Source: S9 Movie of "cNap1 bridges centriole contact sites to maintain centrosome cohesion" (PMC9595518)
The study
The author examines cNap1, a protein found at the proximal end of centrioles, in cultured human cells, using live imaging, expansion microscopy, and artificial targeting of cNap1 to other organelles, to ask what it does in keeping the two centrioles of a centrosome together.

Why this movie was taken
It belongs to the targeting experiments, in which cNap1 is sent to organelles where it is not normally reported. Cells transiently express lyso-cNap1, a fusion of the lysosomal membrane protein LAMP1, cNap1 and the fluorescent protein mScarlet-I (red). LysoTracker (green) marks lysosomes and Hoechst 33342 (blue) marks DNA in nuclei. The cells are probably U2OS, as in the paired untransfected control movie (S10), but this caption does not say. Live Airyscan confocal imaging, one z-slice, one panel, 2 s between frames, 201 frames, no printed clock. Scale bar 3 µm. Much of the last frame is black, apparently an incomplete scan.

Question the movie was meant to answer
How are LysoTracker-positive vesicles arranged, and how do they behave over seconds to minutes, in cells expressing lyso-cNap1?

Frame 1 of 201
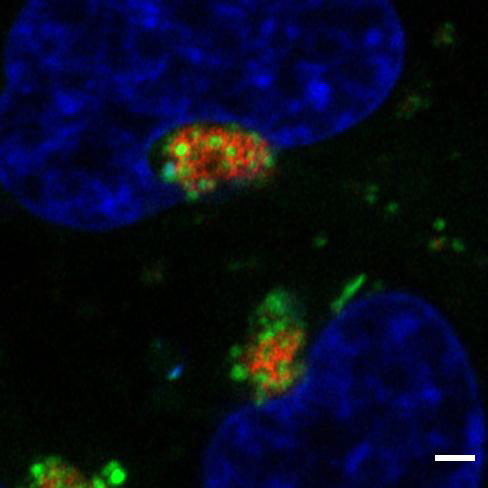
Lysosomes are acidic, membrane-bound degradative organelles. In most cultured cells many form a relatively immobile pool near the nucleus, while a minority travel long distances along microtubules on kinesins and dynein (PMC8938454). cNap1 is a large, coiled-coil-rich protein that normally sits at the proximal ends of centrioles and helps hold the pair together. Fusing it to LAMP1 should display it on the cytosolic face of lysosomes, which tests whether cNap1 can make membranes that are not centrioles stick to one another.

Already at the start, most lysosomes in view are packed into compact clusters against the nuclei, tighter than a loose perinuclear pool would suggest. One, roughly 9 µm long, sits in a deep nuclear indentation, another lies beside the lower nucleus, and a third is partly in view. Within them, lyso-cNap1 forms a near-continuous meshwork around and between round LysoTracker-filled lumens, as expected of a membrane protein concentrated where neighbours abut. Outside, single vesicles carry almost no lyso-cNap1, but two small rosettes beside the upper nucleus and a faint group between the nuclei hold a little of it. One lobe of the lower cluster is also nearly free of it, so packing follows the fusion protein only roughly.

One frame cannot separate adhesion from dynein-driven gathering near the nucleus, or from an effect of LAMP1 overexpression. The nuclear indentation may be pressed in by the cluster, or the cluster may simply occupy an existing hollow. Whether packed vesicles keep their neighbours over time will be more telling.

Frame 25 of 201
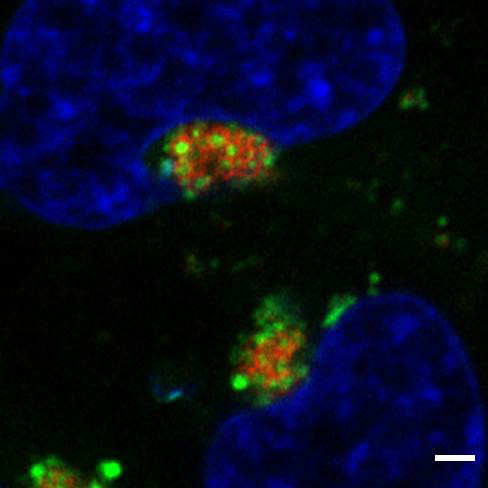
Over these 48 s, the packed lysosomes keep their neighbours, which points to stable attachment rather than loose crowding. In the nuclear indentation, the same brightly LysoTracker-filled lumens hold nearly the same spacing, and lyso-cNap1 still fills the gaps between them. The lower cluster also keeps its overall form, although its edge is less fixed: one peripheral vesicle shifts by under 1 µm and brightens, through acid content, fusion or simply coming into the focal plane.

The surrounding cytoplasm is not frozen. Small vesicles with little lyso-cNap1 change position or enter and leave the slice, and the elongated LysoTracker-positive structure beside the lower nucleus shortens and broadens, perhaps a tubular lysosome bending or tilting. A Hoechst-stained particle turns and shifts, probably inside a large, faint vesicle.

This contrast favours adhesion by cNap1, but dynein could gather the lysosomes while adhesion holds them, and LAMP1 overexpression remains untested here.

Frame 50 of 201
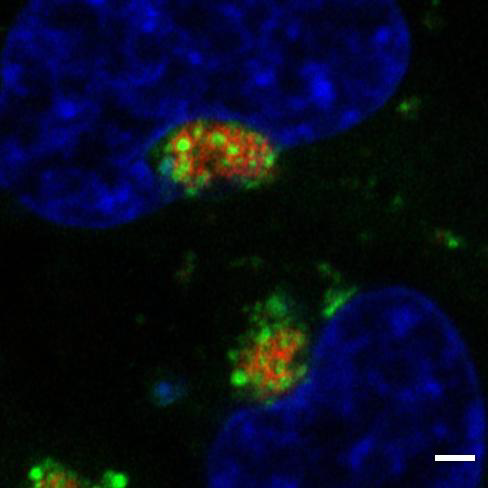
At 98 s, the lysosomes rich in lyso-cNap1 still keep their neighbours, as expected if attachments between their membranes outlast ordinary brief contacts. In the nuclear indentation, the recognisable LysoTracker-filled lumens hold their spacing to within a few tenths of a micrometre.

The lower cluster offers an internal comparison. Its lyso-cNap1-rich core persists, while the lobe with little fusion protein loosens, with small vesicles now distinguishable at its edge. That fits cohesion scaling with lyso-cNap1, although a slight focal shift could contribute. The bright peripheral vesicle stays docked, so low lyso-cNap1 signal does not always mean free movement.

Outside, a LysoTracker-positive vesicle near the lower nucleus creeps along, then apparently jumps about 2 µm in the final 8 s, if it is the same vesicle. Such stop-and-go motion probably reflects microtubule motors, suggesting that transport has not been globally stopped. The Hoechst-stained particle becomes diffuse, probably by turning or leaving focus.

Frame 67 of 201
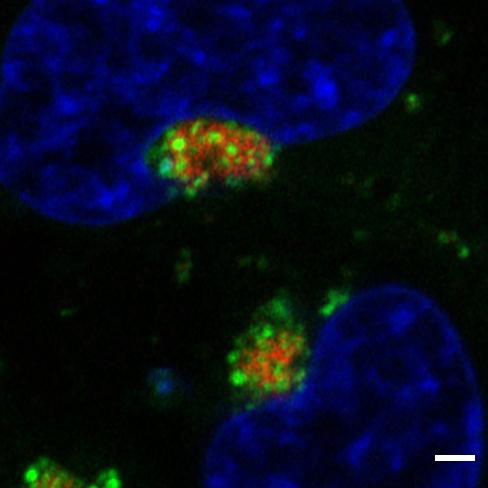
By 132 s, the large assemblies still behave as cohesive groups, while sparsely labelled lysosomes continue to meet and part. In the nuclear indentation, the bright lumens shift by no more than about 0.4 µm and keep their order, even though the nucleus drifts slightly the other way at its far side. The cluster therefore deforms a little without exchanging neighbours.

Toward the cell periphery, a LysoTracker-bright vesicle stays beside a dimmer partner with faint lyso-cNap1, then separates within a few seconds until they are about 1.7 µm apart. Motor pulling probably exceeded a weak contact, if they were attached at all. In contrast, a faint chain with lyso-cNap1 between the two nuclei stays together. Beside the lower nucleus, a small vesicle approaches the elongated structure and becomes indistinguishable from it, through docking, fusion or leaving focus.

The lower cluster's lobe has not dispersed further and now looks more compact, so its earlier loosening is weaker evidence that cohesion scales with lyso-cNap1.

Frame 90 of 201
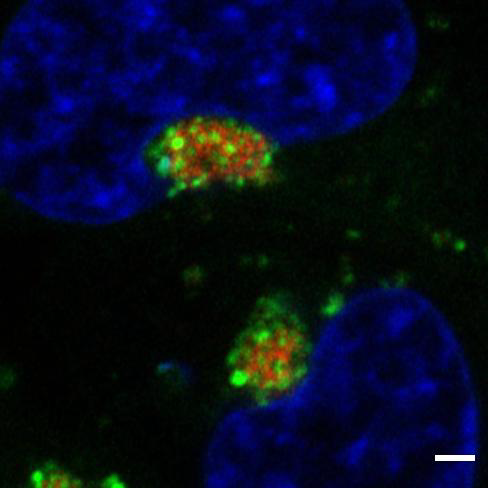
At 178 s, the large assemblies are still cohesive, and rearrangement is mostly confined to their edges and to the sparsely labelled lysosomes. In the nuclear indentation, the recognisable lumens shift by about 0.2 µm or less. At that cluster's cytoplasmic edge, though, a few small LysoTracker-positive vesicles spread into a short string along the nucleus without leaving, as expected if adhesion lets surface members slide or be pulled while still attached.

The faint lyso-cNap1 chain between the nuclei tilts and then becomes compact over the last 15 s or so, apparently moving as a linked group, although it may partly leave focus.

Beside the lower nucleus, small vesicles with little lyso-cNap1 line up with the elongated structure for several seconds and then separate, leaving it rounder. These look like ordinary transient contacts, without clear evidence of fusion. The peripheral pair that parted earlier remains about 1.5 µm apart, so that was a short displacement rather than sustained motor-driven transport.

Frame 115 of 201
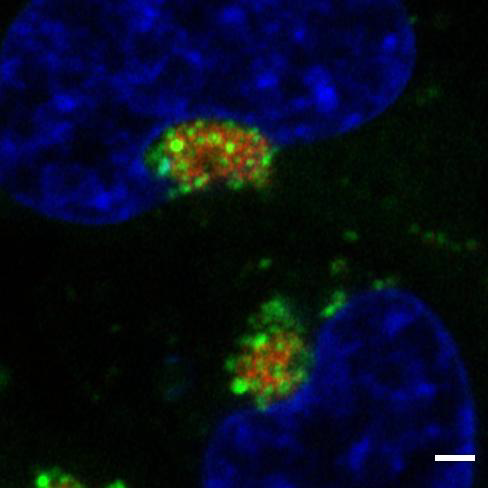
By 228 s, the lyso-cNap1-rich assemblies have been cohesive for nearly four minutes, and they move as units when they move at all. In the nuclear indentation, the landmark lumens shift by about 0.2 µm or less, and the short string of vesicles at the cytoplasmic edge stays attached, ending closer to the cluster. In the lower cluster, the bright peripheral vesicle and its neighbours move together by up to about 0.6 µm, keeping nearly the same spacing. Attachment that transmits force would do this, whereas independently moving vesicles would drift apart.

Sparsely labelled lysosomes keep rearranging. The peripheral pair gives way to a row of faint vesicles about 4 µm long, two with some lyso-cNap1, probably aligned along a microtubule. The chain between the nuclei, recognisable as one group since the start, stretches toward the lower cluster from about 205 s, fades and is gone by about 225 s, dispersing or leaving focus. It had therefore held together, while changing shape, for more than three minutes. The elongated structure beside the lower nucleus now resolves into two lobes, so it may be touching vesicles rather than the single tubule I suggested.

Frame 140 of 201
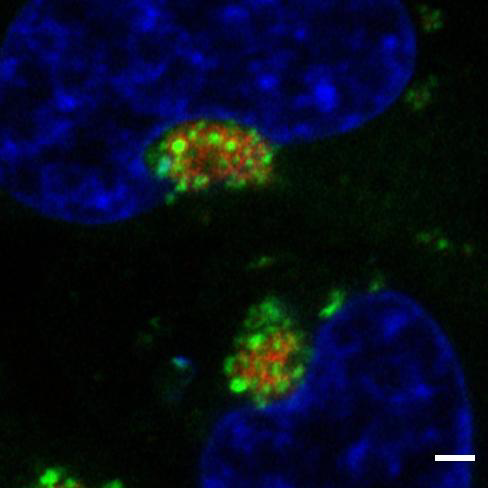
By 278 s, the two main assemblies remain cohesive, and two smaller lysosome groups carrying a little lyso-cNap1 also persist. In the nuclear indentation, the landmark lumens shift by about 0.2 µm or less. The lower cluster shifts by up to about 0.4 µm without exchanging recognisable neighbours, while the adjacent nucleus drifts the same way, so some of that motion may be shared cell movement.

Beside the far flank of the upper nucleus, two rosettes about 2 µm across show LysoTracker-positive vesicles around faint lyso-cNap1. Both were there when recording began, so they did not assemble now. The one nearer the upper cluster had become faint and brightens from about 256 s, probably as it returns to the focal plane; the other comes and goes from the slice. Persistence despite changes in shape suggests small linked groups, without showing what links them.

The peripheral row shortens within about 24 s, then spreads again, suggesting back-and-forth motor transport or loose tethering. The two-lobed structure rounds up and re-elongates, more like touching vesicles changing arrangement than completed fusion. Low lyso-cNap1 signal still accompanies most rearrangement.

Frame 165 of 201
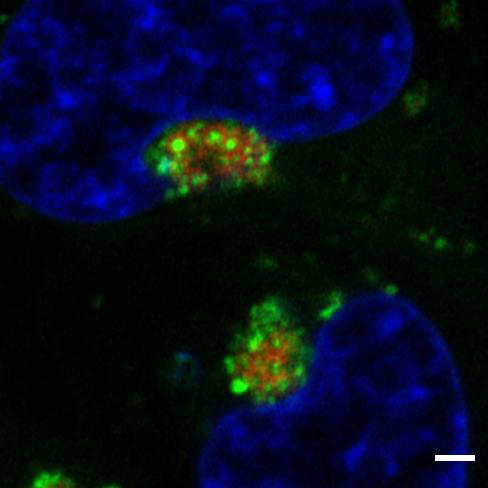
At 328 s, the lyso-cNap1-rich assemblies remain locked in place, and their cohesion does not depend on the nucleus staying still. The landmark lumens in the nuclear indentation and the bright vesicle docked on the lower cluster shift by about 0.1 µm or less, while the far sides of both nuclei draw inward by roughly 0.2 to 0.4 µm. Shared cell movement therefore does not explain their stability, although anchoring near the nucleus still could.

The two rosettes beside the upper nucleus, in view on and off since the start, can now be followed throughout. They move about 1.3 and 0.5 µm without scattering, despite changes in shape, and the nearer one settles into a compact trefoil. This fits small linked groups, but similar rosettes also occur in the untransfected cell of S10, so their persistence does not by itself point to cNap1.

On top of the lower nucleus, a small group with little lyso-cNap1 elongates and then parts within about 20 s. The brighter vesicle slides along the nuclear surface until the two are nearly 2 µm apart. Either a weak contact broke or one lysosome divided, probably with motors pulling. The two-lobed structure nearby persists, however, so scarce lyso-cNap1 does not always mean separation.

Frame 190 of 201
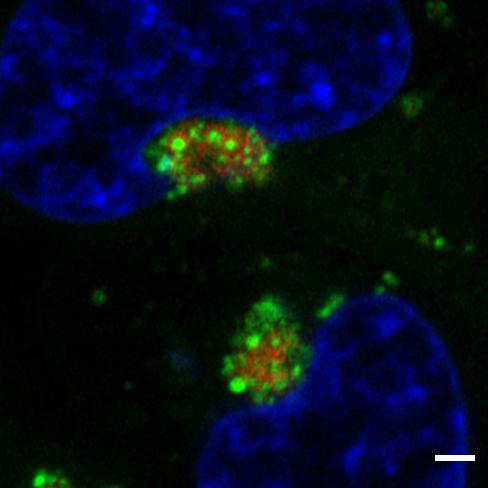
At 378 s, the lyso-cNap1-rich assemblies are still locked together, having kept recognisable neighbours for over six minutes. The landmark lumens in the nuclear indentation and the bright vesicle docked on the lower cluster shift by about 0.1 µm or less. Of the two rosettes beside the upper nucleus, one drifts about 0.4 µm. The other travels roughly 2 µm to the nuclear edge within about 12 s and then comes most of the way back, ending about 0.8 µm from where it began. Its vesicles travel together, as linked cargo would when motors or cytoplasmic flow move it.

The lysosomes that parted above the lower nucleus come back to about 1 µm apart within 8 s. One then fades from the slice and a similar vesicle reappears near the end, so the earlier parting was brief and looks more like transient contact than division. The two-lobed structure nearby becomes a smoother rod, leaving tubule and touching vesicles both possible.

The peripheral row, however, barely changes spacing. Stillness over tens of seconds therefore does not prove adhesion; paused motors or tethering could also explain it. The stronger evidence remains long-lasting neighbour retention in the dense clusters, although dynein gathering and LAMP1 overexpression remain untested here.

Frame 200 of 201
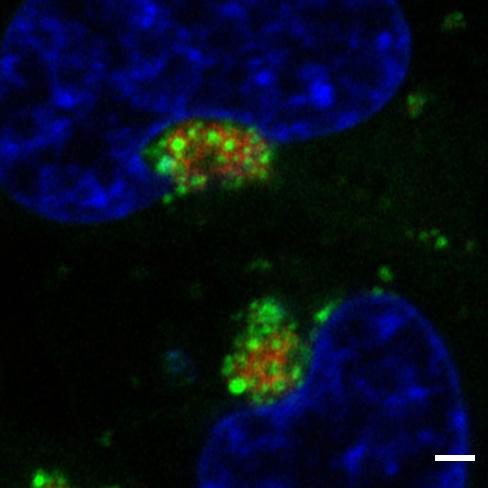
By 398 s, the two large lyso-cNap1-rich assemblies are still cohesive, while a nearby lysosome outside them can still move. The landmark lumens in the nuclear indentation and the vesicle docked on the lower cluster shift by about 0.1 µm or less. In contrast, a vesicle alone in the cytoplasm moves nearly 2 µm in about 6 s, then fades or leaves the slice. That speed suits microtubule motors, so a general loss of transport is unlikely to explain the stable clusters.

One rosette beside the upper nucleus travels about 1.4 µm as a group, again consistent with linked vesicles. The rod beside the lower nucleus becomes one bright vesicle with a faint extension, through tilting or rearrangement.

Overall, the movie supports durable lysosome cohesion where lyso-cNap1 is abundant. It does not show how the clusters formed, and attributing cohesion to cNap1 itself still needs controls, ideally LAMP1 without cNap1.

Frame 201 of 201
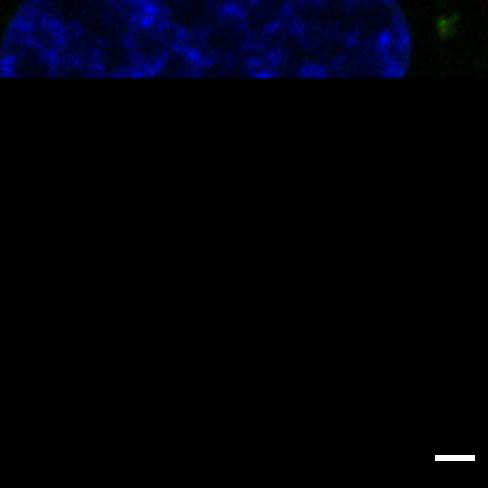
The lysosomes have not dispersed: the final scan stopped early, so both large assemblies and the lower nucleus were simply not recorded. At 400 s this frame therefore says nothing about their cohesion, and the evidence for it ends at 398 s.

In the recorded strip, the upper nucleus keeps its outline and chromatin pattern, as expected over 2 s. The one rosette still in view beside it shifts by roughly 0.6 µm and changes shape slightly, but its LysoTracker-positive vesicles stay together around the lyso-cNap1 signal. That agrees with the earlier view of a small linked group being carried or jostled as a unit, although a single 2 s step is too short to test how durable the links are. The overall conclusion is unchanged: lysosomes rich in lyso-cNap1 keep their neighbours for minutes, while the cause still has to come from controls.

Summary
In many cultured cells lysosomes form a relatively immobile perinuclear pool, and a minority travel along microtubules (PMC8938454). Here lyso-cNap1 should display cNap1 on their cytosolic surface, where it could link neighbouring membranes. From 0 s, most LysoTracker signal in view, roughly 80%, is already in clusters packed beside nuclei, with lyso-cNap1 forming a meshwork between the lumens. Through 398 s, the recognisable lumens in the nuclear indentation keep their order. The lower cluster deforms slowly and shifts with the drifting nucleus, by up to about 0.6 µm in one interval (to 228 s), but its recognisable vesicles mostly stay together. lyso-cNap1 dims gradually, probably by bleaching.

Outside the clusters, lysosomes with little lyso-cNap1 meet, part and sometimes move quickly: one pair separates by 132 s, and one vesicle travels nearly 2 µm in about 6 s near 398 s. Two small rosettes, present from 0 s, change shape and shift without scattering; one moves about 2 µm and largely returns between 328 and 378 s. Adhesion probably holds packed lysosomes together, while dynein may have gathered them. The final scan, at 400 s, is incomplete and does not show the large clusters.

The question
In these cells, LysoTracker-positive vesicles are mostly packed into juxtanuclear clusters rich in lyso-cNap1, and packed neighbours stay together for minutes, most clearly in the indentation, where order lasts more than six. A minority lie outside and keep moving or rearranging. Frame 1 shows the arrangement, frames 67, 115 and 190 show the same landmark lumens in place, and frames 190–200 show continuing motion elsewhere.

The untransfected cell in S10 looks different: its lysosomes spread some 20 µm from the nucleus in loose groups that rearrange. Over 2 min, the fine LysoTracker pattern keeps a correlation of about 0.7 in both dense clusters here, against about 0.3–0.6 across regions of S10. Expression of lyso-cNap1 is thus associated with tighter, steadier packing, in one field of each kind.

Whether cNap1 itself causes this is only partly answered. Clustering began before recording, a single slice loses vesicles, and rosette-like groups also persist in S10, so the rosettes are weak evidence. LAMP1 without cNap1 is still needed.

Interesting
1. A Hoechst-stained spot overlaps LysoTracker at the edge of the indentation cluster in frames 1–190, and another Hoechst-stained particle turns inside a faint vesicle in the cytoplasm. Transfected plasmid is possible, but the untransfected cell in S10 also has Hoechst-stained bodies among its lysosomes, so engulfed material or trapped dye would suffice. The overlap is clear; the identity is a guess. Fluorescently tagged plasmid would test it.

2. Both nuclei are concave beside a cluster, deeply so in the upper one. A cohesive mass might press on the nucleus, or gather in an existing centrosome-side hollow. The association is clear, but the cause is not. Filming from the onset of inducible expression, with lamin and centrosome markers, would show which comes first.

3. The lower cluster's lobe has little lyso-cNap1, about a fifth of the core's level relative to LysoTracker, yet remains attached from frame 1 to 200. Its fine pattern changes somewhat faster than the core's. Few linkers may suffice, or ordinary tethers or dynein may hold it. Confidence is moderate because focus varies and the lobe is blurred. Graded expression, volumetric tracking and acute dynein inhibition could separate these.

